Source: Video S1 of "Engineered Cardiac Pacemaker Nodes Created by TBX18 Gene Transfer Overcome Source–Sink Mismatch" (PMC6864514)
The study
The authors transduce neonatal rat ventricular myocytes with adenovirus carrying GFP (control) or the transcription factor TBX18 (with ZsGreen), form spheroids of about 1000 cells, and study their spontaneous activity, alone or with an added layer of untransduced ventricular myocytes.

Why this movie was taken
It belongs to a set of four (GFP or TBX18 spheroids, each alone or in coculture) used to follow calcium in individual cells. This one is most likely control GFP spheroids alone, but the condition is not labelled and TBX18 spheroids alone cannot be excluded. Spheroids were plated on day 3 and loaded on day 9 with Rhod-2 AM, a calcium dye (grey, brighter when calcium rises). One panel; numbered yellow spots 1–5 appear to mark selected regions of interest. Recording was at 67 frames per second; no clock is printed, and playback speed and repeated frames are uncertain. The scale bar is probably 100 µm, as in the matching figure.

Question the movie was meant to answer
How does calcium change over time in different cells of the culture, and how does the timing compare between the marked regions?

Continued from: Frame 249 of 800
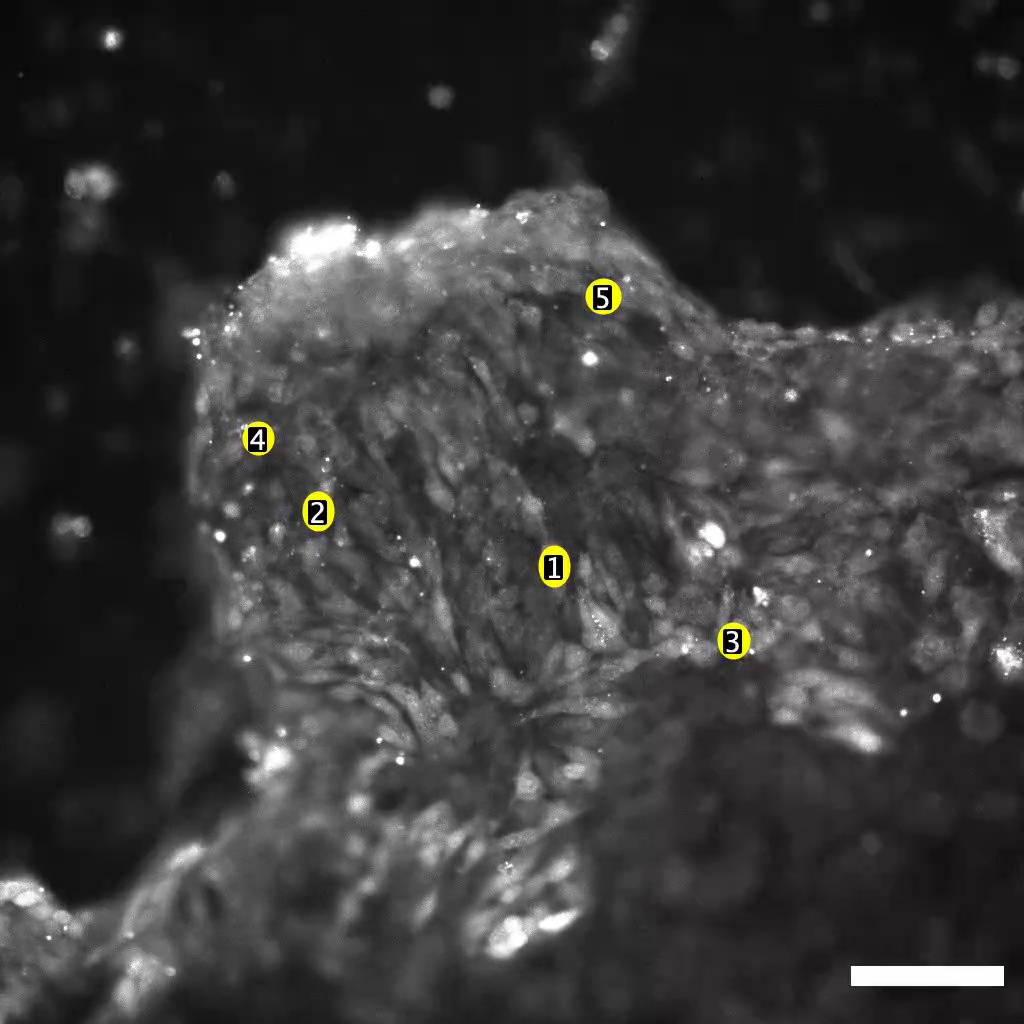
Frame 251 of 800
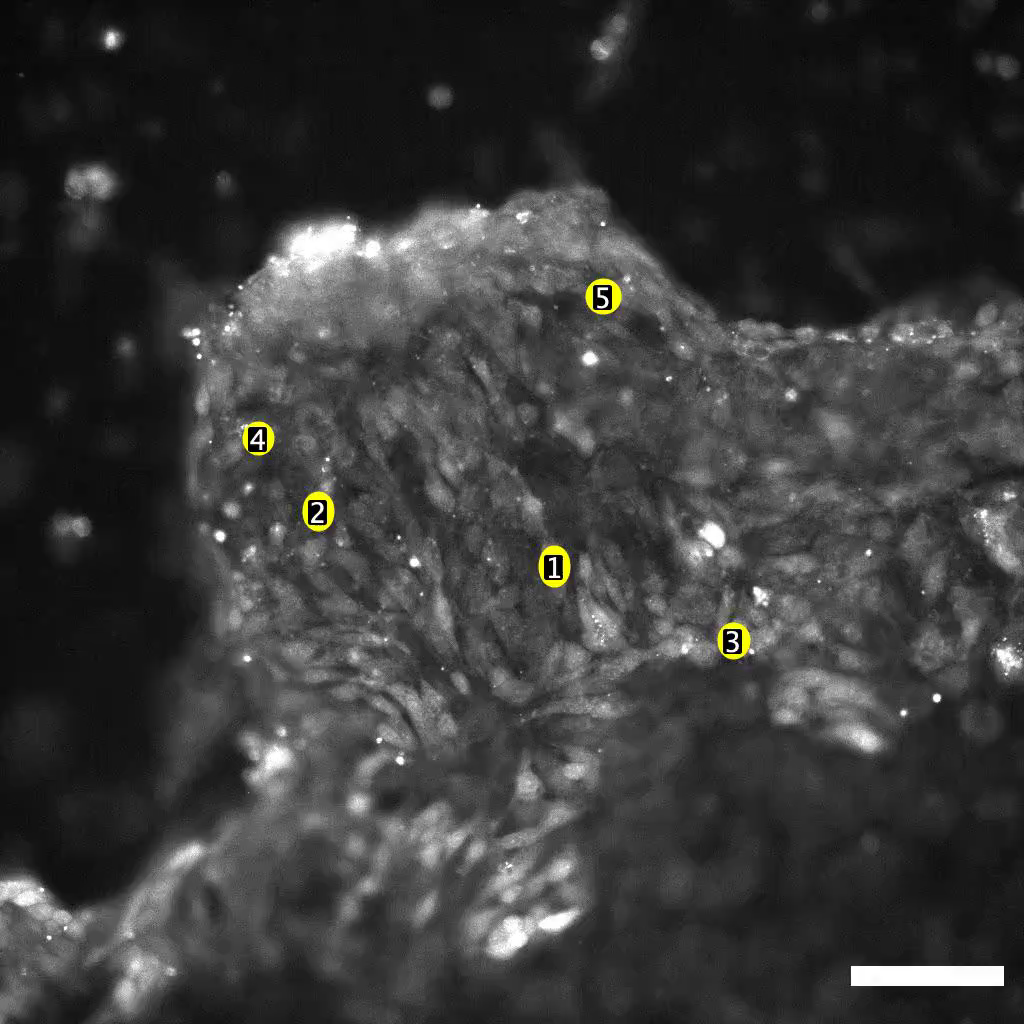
No shared calcium transient begins here. Fine texture sharpens at once everywhere, even in the empty area around the tissue, while average Rhod-2 in the lobe and sheet dips by less than 1% instead of rising, so the step is a video-encoding refresh and not calcium release.

One cell in the sheet beyond region 3 is in the middle of its own upstroke. It began to brighten just before this step and gains about a tenth across it, faster than a store leak would and about as fast as the other local rises. It is a cell that has fired before, which fits repeated release from a store that refills between events. Its neighbours do not rise with it.

The interval lasts only about 30 ms if each frame is one exposure. It carries no activation order for regions 1–5 and says nothing new about their coupling.

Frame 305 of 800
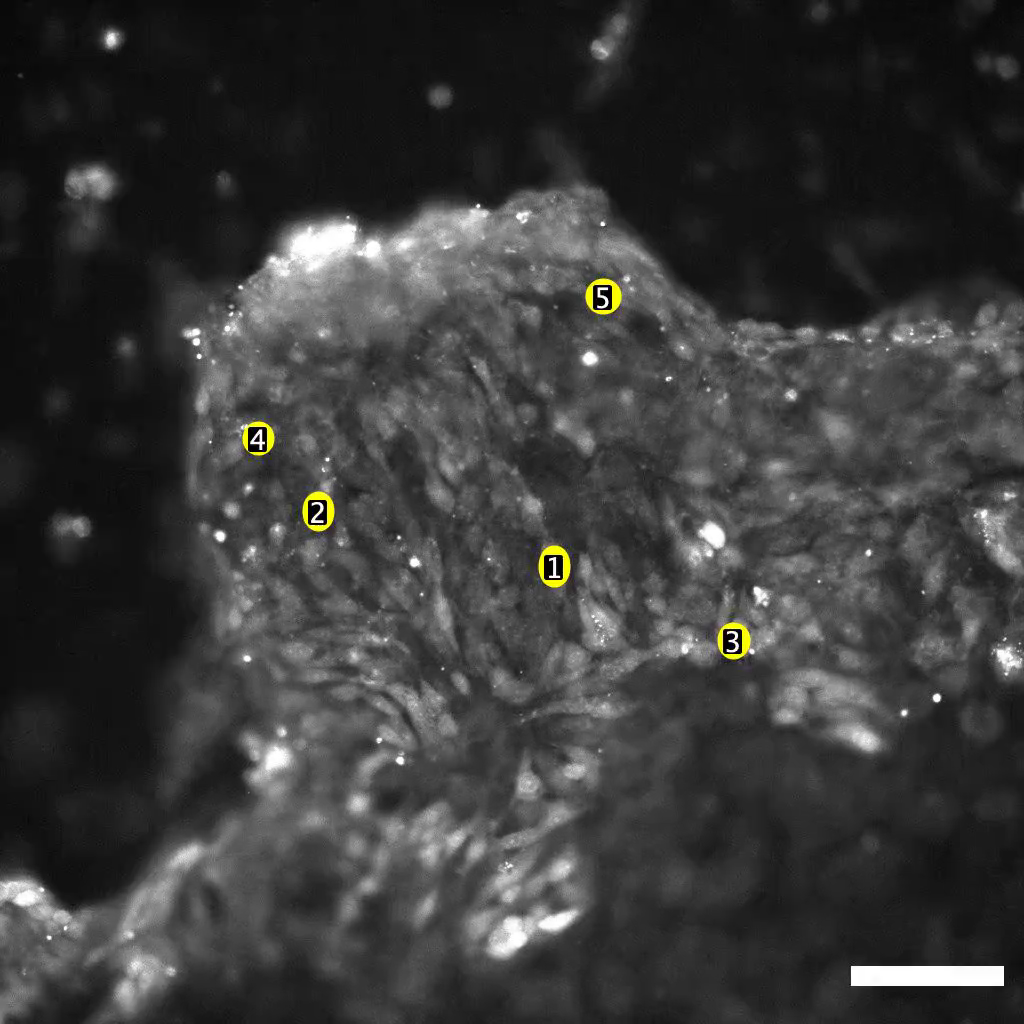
The cell beyond region 3 in the sheet completes its rise, peaking near frame 255 and returning close to rest about 0.15 s later, if each frame is one exposure. A second sheet cell a few cell widths away peaks near frame 275, about 0.3 s later, so the two are not locked together. About 19 local rises occur, the largest a 27% gain in the out-of-focus strip below the lobe near frame 293.

Cells beside the marked regions also take separate turns: near frames 267 for region 3, 279 for region 2, 287 for region 4 and 305 for region 5, each by several per cent. This is a spread of more than half a second. Well-coupled myocytes would normally cross this distance in a few tens of milliseconds, so these rises are better explained by independent activity than by one conducted impulse.

No bundle shortens and the average signal of lobe and sheet stays flat. With about 4.5 s recorded, any regular tissue-wide rhythm would be slower than about 13 beats per minute.

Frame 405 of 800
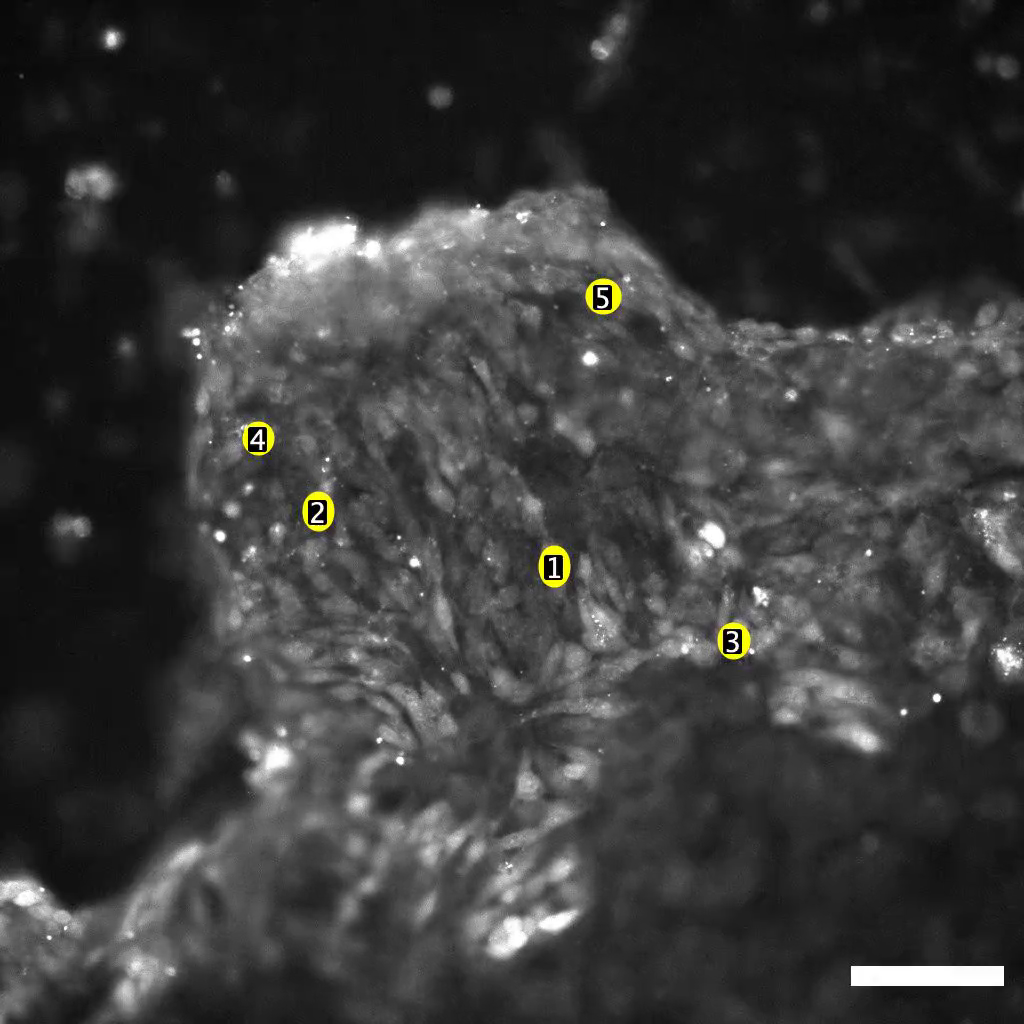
Single cells keep firing out of step for another 1.5 s, if each frame is one exposure, with about 37 local rises spread over the lobe, the sheet and the tissue below. The small cell in the curved lower bundle rises again near frame 361, about 14% above rest and roughly 4 s after its first transient, so its earlier event was not a one-off. The rounded cell below the lobe also repeats, more weakly, near frame 330. A blurred cell in the strip that fired near frame 49 fires again near frame 317.

Beside the marked regions, spots rise near frame 333 for region 1, 359 for region 4 and 395 for region 3. Intervals differ from cell to cell and within a cell, which suits stores that refill and release by themselves better than a common pacemaker.

The average signal of the lobe stays flat and no bundle shortens. With about 6 s recorded, any regular tissue-wide rhythm would be slower than roughly 10 beats per minute. The cells are therefore active individually but not acting as one tissue.

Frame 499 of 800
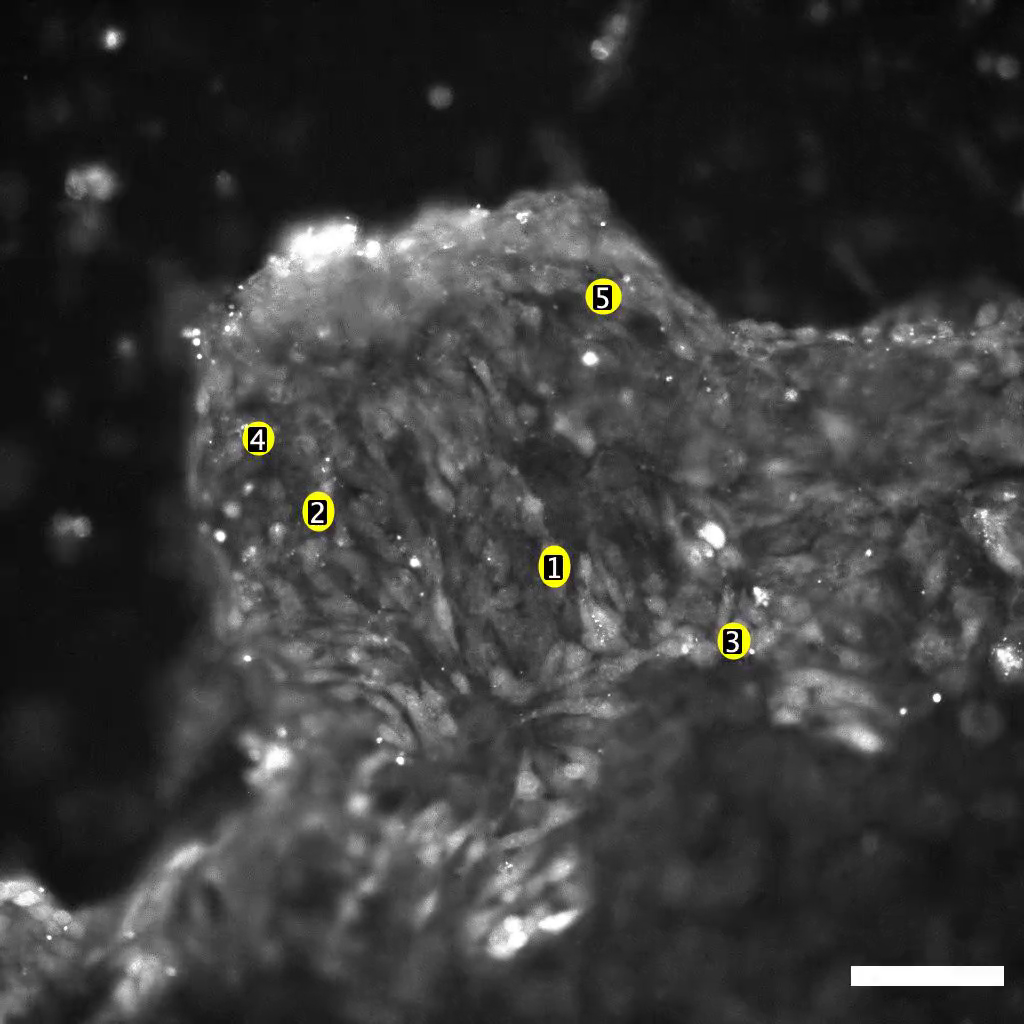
The uncoordinated firing goes on, with about 30 local rises in 1.4 s if each frame is one exposure. In the out-of-focus strip below the lobe one spot peaks near frame 433 and a spot touching it near frame 455, a gain of about 27%. Calcium, or a messenger that mobilises it, may have passed from one to the other, but two adjacent cells firing by chance cannot be excluded. The small cell in the curved bundle fires again near frame 471, only about 1.6 s after its last rise, so its rhythm is irregular.

Spots beside regions 2 and 5 both rise near frame 473 and one beside region 1 near frame 483. Region 2's neighbour rose alone last time, near frame 279, so this grouping has not held.

In other work, confluent neonatal rat ventricular myocytes oscillate together through gap junctions, while separated cells oscillate out of step [PMC3338611]. The pattern here resembles the second case, although the cells touch. No bundle shortens, and any regular tissue-wide rhythm would be slower than about 8 beats per minute.

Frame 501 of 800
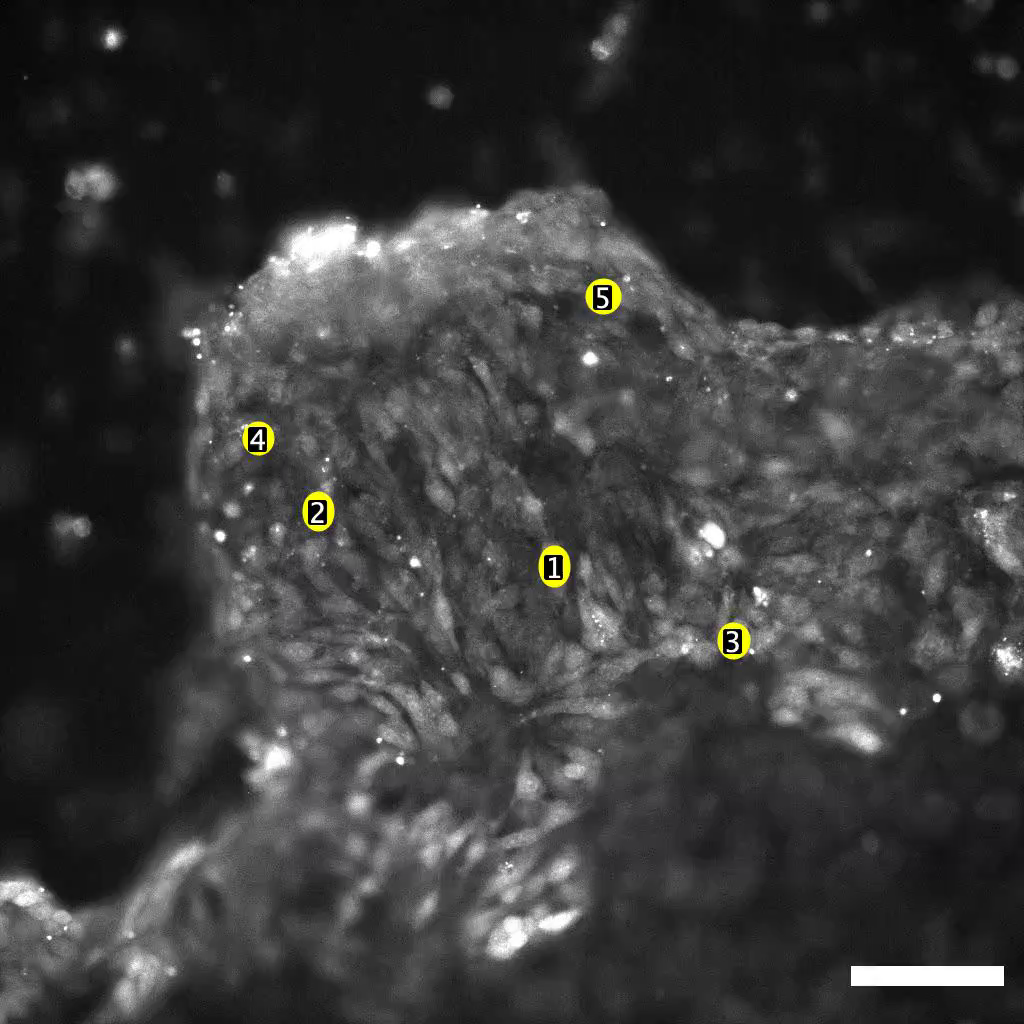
The tissue shows no shared calcium release here: the abrupt, fine-grained change across the lobe and sheet is a video-encoding refresh. It comes 250 frames after the step at frame 251, arrives everywhere at once, including the empty area around the tissue, and leaves average Rhod-2 in lobe and sheet slightly lower rather than higher. No bundle shortens, though at about 30 ms, if each frame is one exposure, force would hardly have had time to develop.

No single cell makes a clear upstroke across this step either, which fits sporadic local events separated by gaps. The sites that have been firing differ in timing and rate, so a simultaneous change in all of them would itself be out of character for this culture.

Compression may hide weak calcium changes between refreshes, so faint events in single cells are probably undercounted. Strong tissue-wide transients would not be hidden.

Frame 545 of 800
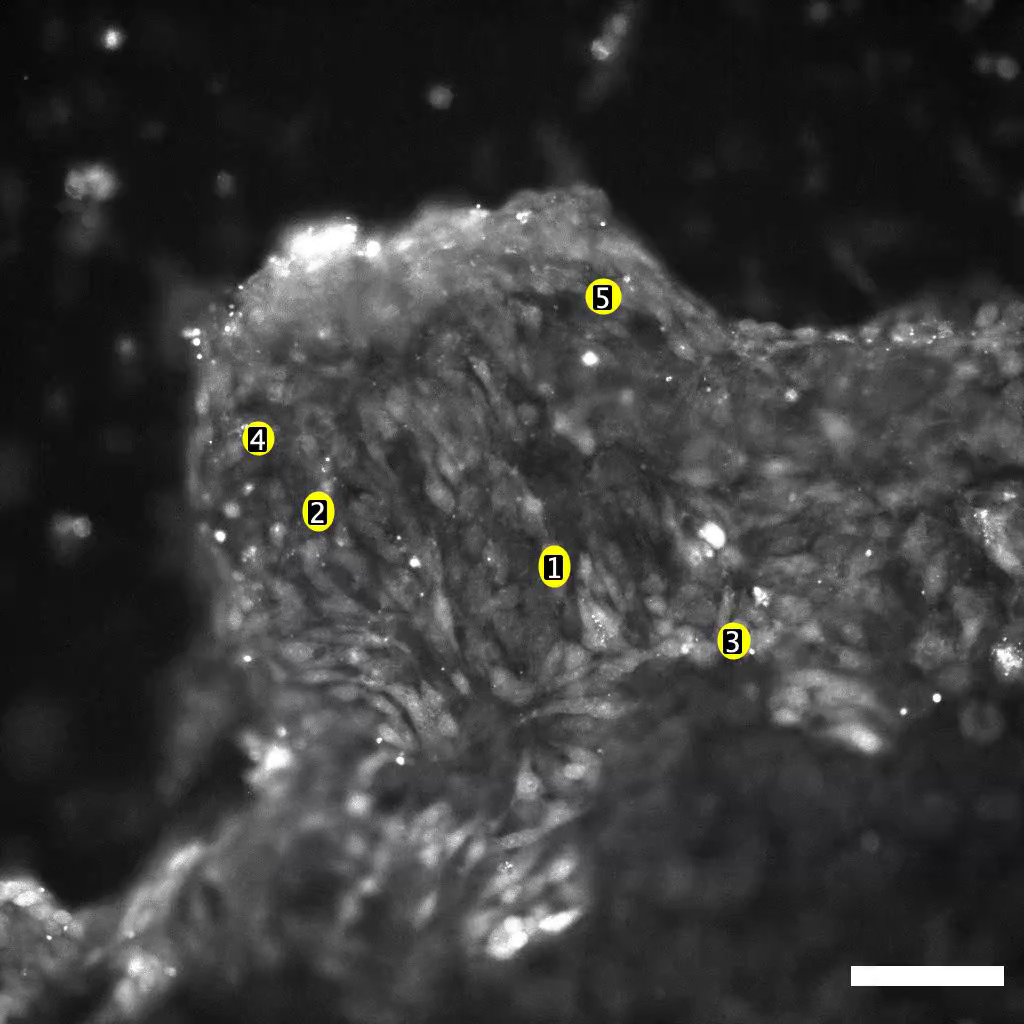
Scattered cells resume their separate calcium rises, about 12 in 0.65 s if each frame is one exposure. The blurred cell in the strip below the lobe that fired near frames 49 and 317 fires a third time near frame 517, and a neighbour in the strip follows near frame 543. In the sheet, three cells around and beyond region 3 peak at frames 523, 525 and 527, each about 10–12% above rest. They sit some 60–180 µm apart with level cells between them. They might share a trigger, but they have usually peaked apart before, so chance is also possible. A spot beside region 4 rises about 7% near frame 541.

The lobe and sheet as a whole neither brighten nor shorten, although the interval is long enough for a normal beat to release calcium, develop force and largely relax. The refresh at frame 501 was therefore not the start of a beat.

With about 8.1 s recorded, any regular rhythm of strong tissue-wide beats would be slower than roughly 7 per minute.

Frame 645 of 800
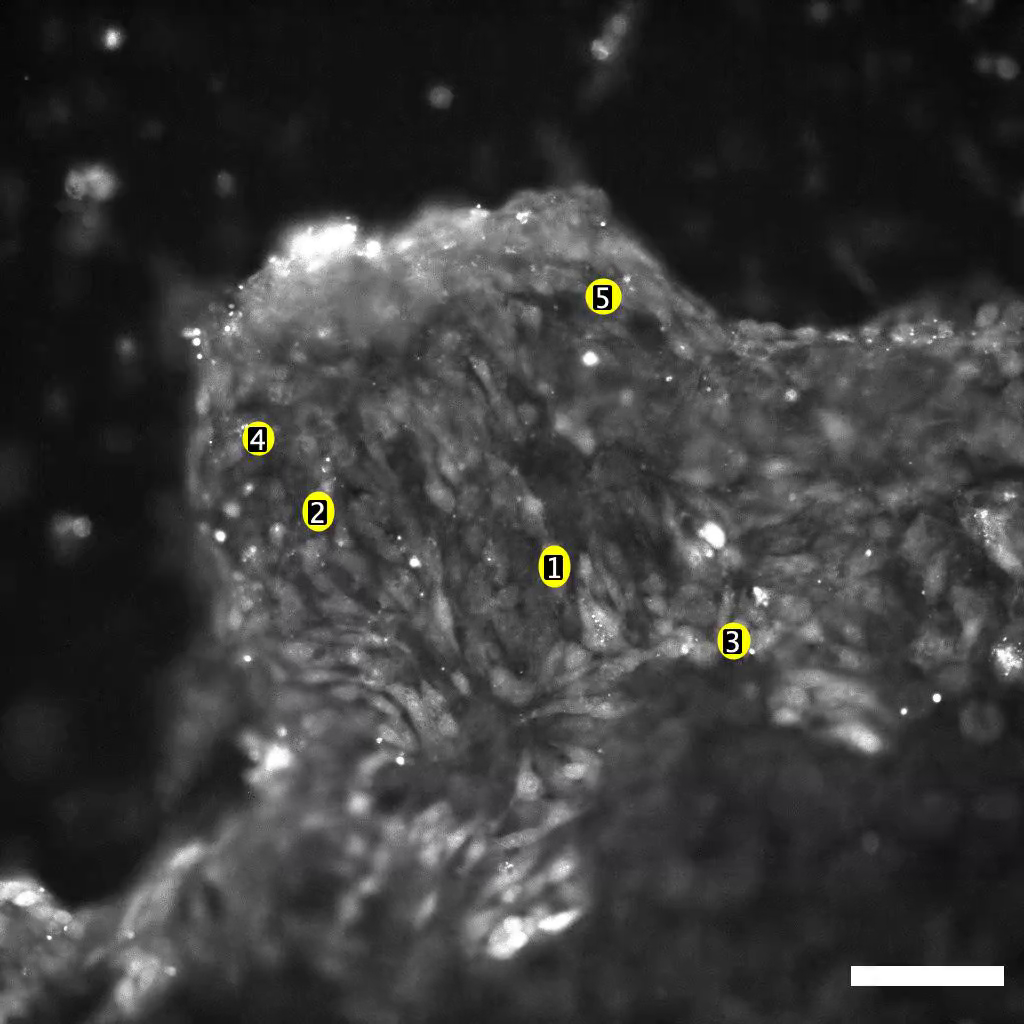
Cells go on firing singly for another 1.5 s, if each frame is one exposure, with about 21 local Rhod-2 rises. The largest, about 25%, is in the out-of-focus strip below the lobe near frame 589. The frequently active cell in the sheet beyond region 3 rises again near frame 597, about 1.1 s after its last peak. Spots beside regions 3 and 1 rise near frames 575 and 611, again well apart.

The events are now sparser than in the first few seconds. Stores releasing less often, photodamage or a harder-to-read compressed signal could each explain this, and the movie does not separate them.

No bundle shortens and no transient crosses the lobe. With about 9.6 s recorded, any regular rhythm of strong beats would be slower than roughly 6 per minute. If this is a spheroid meant to pace its neighbours, its cells are not pooling their activity into a shared beat; GFP control cells with weak coupling would look the same.

